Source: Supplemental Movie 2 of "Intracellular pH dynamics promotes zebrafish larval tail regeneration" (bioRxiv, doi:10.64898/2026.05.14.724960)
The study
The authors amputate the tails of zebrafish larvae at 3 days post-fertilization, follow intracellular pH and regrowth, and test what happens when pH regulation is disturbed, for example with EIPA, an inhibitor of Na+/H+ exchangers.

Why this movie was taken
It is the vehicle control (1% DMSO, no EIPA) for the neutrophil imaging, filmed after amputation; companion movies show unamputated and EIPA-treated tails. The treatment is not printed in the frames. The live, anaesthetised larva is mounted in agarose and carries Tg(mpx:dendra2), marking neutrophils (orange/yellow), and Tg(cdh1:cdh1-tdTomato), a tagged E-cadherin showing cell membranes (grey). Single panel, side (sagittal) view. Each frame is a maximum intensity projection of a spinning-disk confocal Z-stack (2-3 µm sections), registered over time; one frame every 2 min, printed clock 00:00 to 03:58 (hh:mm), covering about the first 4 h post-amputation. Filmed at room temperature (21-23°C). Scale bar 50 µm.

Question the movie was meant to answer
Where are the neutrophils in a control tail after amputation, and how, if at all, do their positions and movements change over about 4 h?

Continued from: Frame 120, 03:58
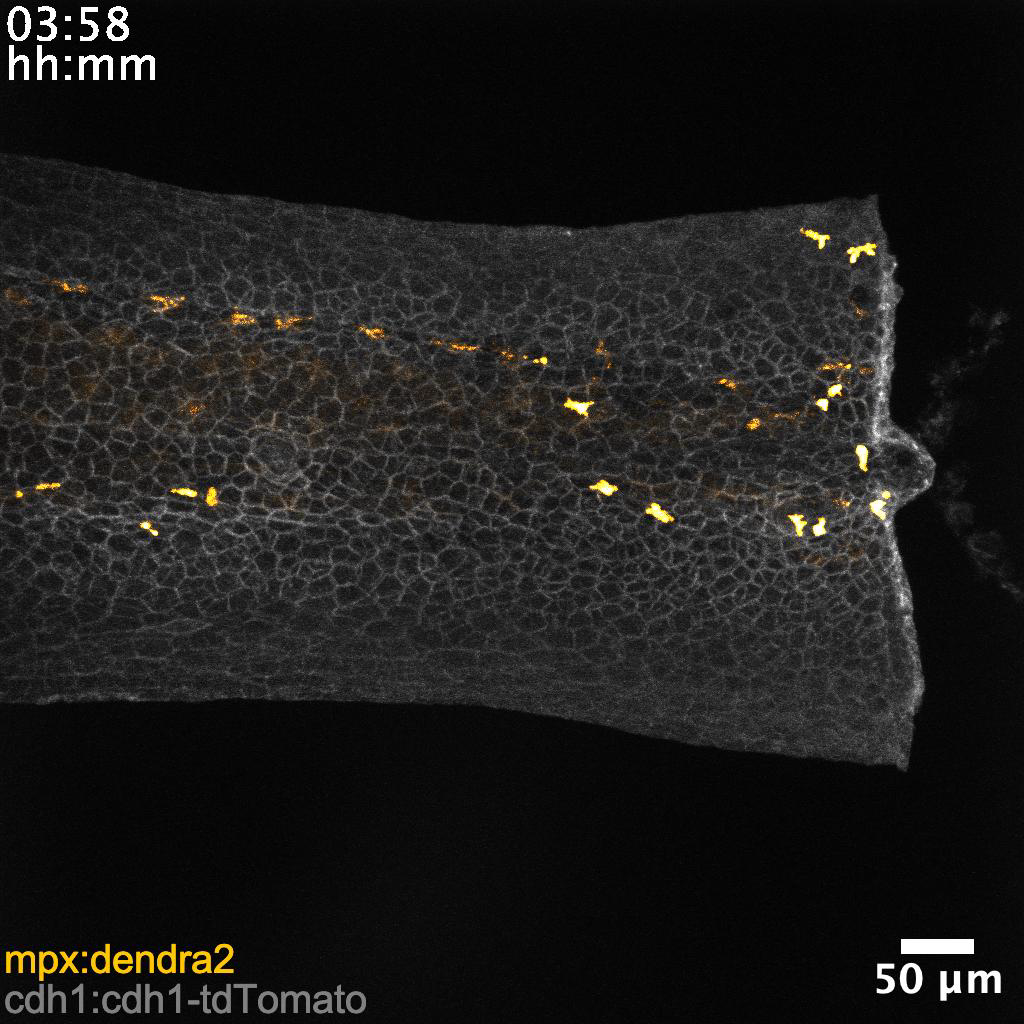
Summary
Wounded tissue releases cues that guide crawling neutrophils. In other zebrafish wounds these include hydrogen peroxide, lipids and chemokines, none measured here. At 00:00 all but one of about 18 neutrophils lie along the ventral trunk border, probably in or beside the caudal blood-forming tissue, with four or five within 90 µm of the cut. From 00:04 to 00:24 they converge, often at 4-6 µm/min with faster bursts, and about five reach the margin. They cluster at 00:32, but the cluster loosens by 00:44 as cells leave. The single dorsal neutrophil first runs headward, then reverses and reaches the wound by 01:22.

From then on occupancy fluctuates: cells spread along the cut, regroup (01:52), withdraw (02:52), return (03:22) and spread again (03:58). A weak attractant opposed by dispersal could explain this, and so could largely undirected crawling. Meanwhile the cut edge contracts by 00:08, holds until about 00:24 and regains its length by about 01:00. An epidermis-covered bulge appears over the trunk core from about 01:00 and is a smooth dome by 02:22, then barely changes.

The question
At the population level, this movie answers clearly for this larva. Neutrophils shift from the ventral border (00:00) toward the cut (00:24). They occupy the margin near the trunk core, with outliers dorsally and ventrally (01:00), and later also lie well headward, including in the dorsal trunk (02:52). In the wound half of the tail, crawling averages nearly 7 µm/min with a net woundward bias of about 3.5 µm/min in the first 24 minutes. The bias is near zero from about 00:32, and speed falls to about 4 µm/min after 02:00. At 03:58 five remain within 45 µm of the edge, with three just beyond, so the response has not resolved.

The companion unamputated tail, apparently the same larva, already has its neutrophils along the ventral border. They crawl at about 3 µm/min without a tailward bias, so the starting position is normal and the early speed and direction are what change after the cut.

Individual fates are only partly answered: 2-min sampling, crossings and projected depth blur identities, so some departures could be misassigned. One larva cannot separate amputation from handling or show what Na+/H+ exchange contributes; that needs replicates and EIPA.

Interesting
First, directed recruitment ends early while crawling goes on. Later departures and returns may need no repellent and little attractant: in another zebrafish tail study, neutrophils leaving a wound fitted undirected diffusion better than directed exit (PMC3413999). The visible count also stays near 17-18 (00:00, 01:00, 03:58), so the wound may mostly redistribute local cells. I am moderately sure, because cells can enter or leave the field and imaged depth. Photoconverting dendra2 in individual cells at the wound and tracking them in 3D would test it.

Second, the cut edge shortens by about a fifth within eight minutes, recovers by 01:00 and ends about 6% longer than it began. The change itself is clear; actomyosin contraction, folding or osmotic swelling could cause it. Myosin imaging, myosin inhibition and isotonic medium would separate these, with volume measurements under EIPA.

Third, the dome aligns with the trunk core, and neutrophils repeatedly gather at its base or enter it. It may be extruded notochord and a local source of attractant; I am moderately confident of the first, because such beads elsewhere form within minutes (PMC6167316), and much less of the second. A small dendra2 body at its ventral base stays put all film and could be a dead cell or fragment. A notochord reporter, a death marker and amputations sparing the notochord would test these.

